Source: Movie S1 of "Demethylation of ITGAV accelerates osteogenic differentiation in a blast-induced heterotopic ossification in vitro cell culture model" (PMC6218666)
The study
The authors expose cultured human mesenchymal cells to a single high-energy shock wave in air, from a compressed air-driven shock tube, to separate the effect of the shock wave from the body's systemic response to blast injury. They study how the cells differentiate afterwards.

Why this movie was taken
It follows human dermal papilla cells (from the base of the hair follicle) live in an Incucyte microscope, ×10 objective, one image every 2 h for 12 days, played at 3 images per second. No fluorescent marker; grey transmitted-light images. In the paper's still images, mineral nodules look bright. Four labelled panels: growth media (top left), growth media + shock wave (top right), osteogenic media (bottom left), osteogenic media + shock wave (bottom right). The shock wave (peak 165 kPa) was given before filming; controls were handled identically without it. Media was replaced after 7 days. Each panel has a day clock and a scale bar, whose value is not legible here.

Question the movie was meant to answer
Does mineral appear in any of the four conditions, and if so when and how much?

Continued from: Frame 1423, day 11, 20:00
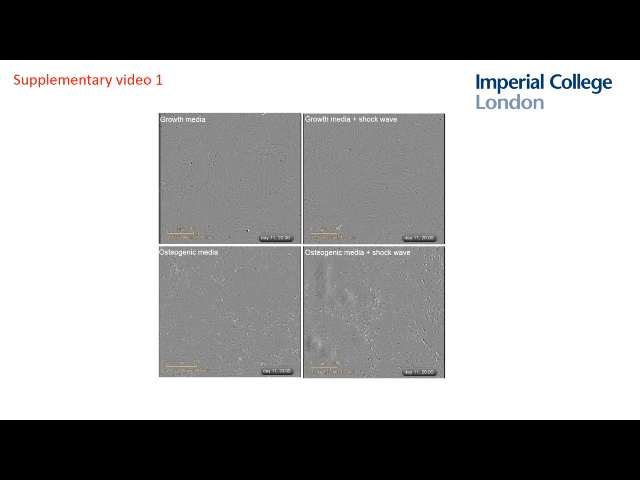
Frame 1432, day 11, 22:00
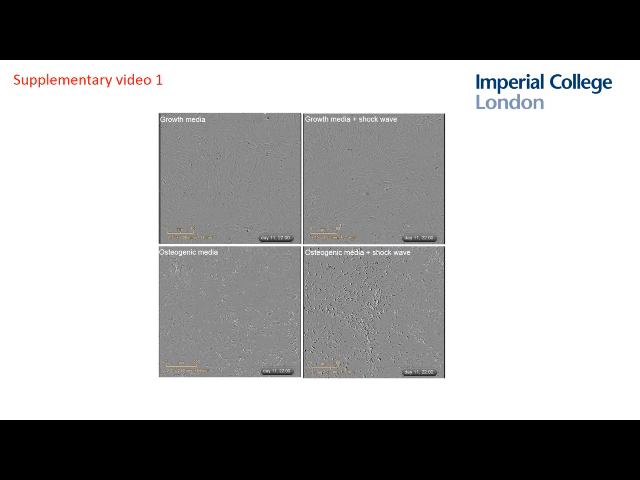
The shocked osteogenic cells are still carrying their small bodies, and the layer has returned to much the same state as at 16:00. Bodies through the central, upper and one lateral part are dark and sharply edged again, while those on the opposite side are faint and bright. A repeatable, reversible swap fits changing focus over persistent structures, not a second burst of mineral or sudden cell death, and no gaps open in the layer.

This view again shows bodies well beyond the central band, including where floating smudges have cleared since 20:00. My emphasis on the band therefore understated their spread. Calcium phosphate nucleating at many sites in a collagen-rich matrix would give this pattern, but attached, rounded or shrunken cells could too.

Unshocked osteogenic cells keep scattered bright points; because their contrast differs, the two amounts cannot be compared fairly. Both growth-media cultures keep spindle streams, and the few new small bodies over the shocked one are probably loose material, not mineral.

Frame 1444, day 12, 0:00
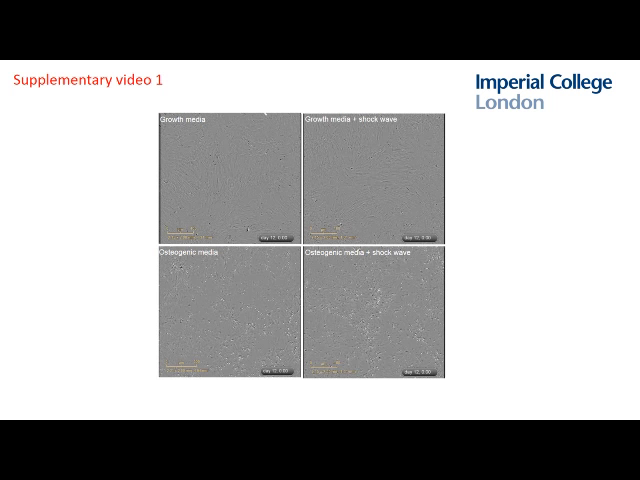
The shocked osteogenic cells end the film with their small bodies still in place: those that were dark and sharp at 22:00 are bright points again along the same central band, and the cluster low on one side remains. This is another focus reversal, not dissolution or new crystals.

Unshocked osteogenic cells keep their upper-corner cluster and lower points. With both layers now in similar contrast, the amounts look roughly comparable, though the shocked points gather more along the band, over stretches of layer that were already coarse-grained on day 6.

Neither growth-media culture has built up such bodies, so visible mineral, if that is what this is, needed osteogenic media and not the shock alone. Candidates built up as dark specks through the morning of day 9 with shock and of day 10 without, about 20 hours apart, which is consistent with faster onset. However, one field per condition, unstable focus and no mineral stain leave timing, amount and identity unproven.

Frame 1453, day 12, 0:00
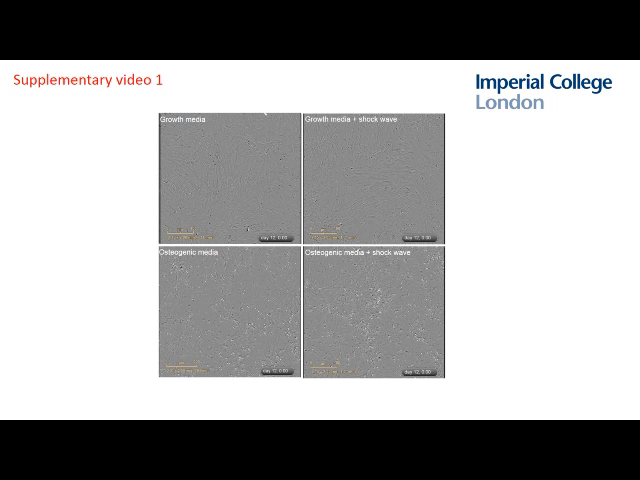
The cells show no further change, because the clock still reads day 12, 0:00 and every body in all four cultures sits exactly where it was: the film is holding its last image. No biological time has passed, so this stillness is not extra evidence that the bodies are anchored, nor that mineralization has reached a plateau.

The end state therefore stands as described. Both osteogenic cultures carry many small refractile bodies, gathered along the central band in the shocked layer and denser in the lower part of the unshocked one, while both growth-media cultures remain streams of spindle cells. Calcium phosphate growing at many small sites in secreted collagen is still the probable explanation, with attached, rounded cells as the main alternative. A calcium or phosphate stain, such as alizarin red or von Kossa, would be needed to separate them.

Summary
Human dermal papilla cells are fibroblast-like mesenchymal cells that already carry alkaline phosphatase and can calcify in osteogenic media (PMC7277435). In bone-forming cells that enzyme sits on matrix vesicles and removes the inhibitor pyrophosphate, so calcium phosphate can form and spread along collagen (PMC8069967). None of those steps is visible here.

All four cultures start as attached, spindle-shaped layers, and no mass rounding or detachment follows the shock. The osteogenic fields look denser from the first image. By day 6, growth-media cells align into curving streams, which they keep to day 12. Early on day 6, after the plate was apparently moved, rounded, probably dividing cells become common for some 14 hours, most in shocked growth media. Shocked osteogenic cells develop a coarse texture from days 2–3. It seems to jump on days 6 and 8, but all four fields moved together; the texture stayed on the same stretches of layer. Small refractile bodies then build up, first as dark specks and then, after a focus change, as bright points: between about 6:00 and 12:00 on day 9 with shock, bright by 14:00, and between about 2:00 and 10:00 on day 10 without, bright by 12:00. Both sets last to day 12, through further contrast reversals. These are probably small mineral deposits; attached rounded or dying cells remain the main alternative.

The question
The movie answers partly. Probable mineral appears in both osteogenic cultures and in neither growth-media culture, so the shock alone produced no visible mineral. None is recognisable at day 0 or day 6, 10:00. Candidates build up from about 6:00 on day 9 with shock and about 2:00 on day 10 without, an onset about 20 hours earlier after shock, judged in the same dark contrast. Bright points then level off from early day 10 with shock and late day 10 without. At day 11, 16:00 the shocked culture seems to hold far more, but its contrast has flipped to dark. At day 12, 0:00, in similar contrast, the amounts look roughly comparable (about 160 and 140 bright points per measured area, against about 10 or fewer in growth media). Amount, identity and a shock effect stay unproven: one field per condition, unstable focus, no mineral stain.

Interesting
1. Spindle streams are clearer in growth media than in osteogenic media. Local alignment is higher in growth media on days 8–11, though grain and bodies in the osteogenic layers lower that measure. Osteogenic cues or secreted collagen may change cell shape, adhesion or density; human skin fibroblasts on collagen are rounder and swirl over shorter distances (PMC7719137). Moderately sure of the difference, unsure of the cause. Test: stain actin and nuclei, then measure alignment at matched densities.

2. Refractile bodies appear where the osteogenic layer was already coarse days before. Once field movement is removed, the texture map of day 6 matches the map of bodies on day 10 in both osteogenic cultures (correlation 0.64), far better than displaced controls and much better than in growth media (about 0.2). Crowded cells may deposit more collagen and so set where crystals nucleate. Fairly sure of the match, unsure of the cause. Test: track cell density live, then co-stain collagen and mineral; seed cells in patterned stripes and block collagen secretion.

3. The bodies build up over some 6 to 8 hours at many scattered sites, in the same sequence in both osteogenic cultures, about 20 hours apart. This could reflect a supersaturation threshold reached earlier after shock, or a coordinated cell death; ordinary variation between wells could also give the delay. Low confidence in a shock effect. Test: replicate wells, shift the feeding day, add pyrophosphate or an alkaline phosphatase inhibitor, and image a live calcium-mineral dye with a death marker.

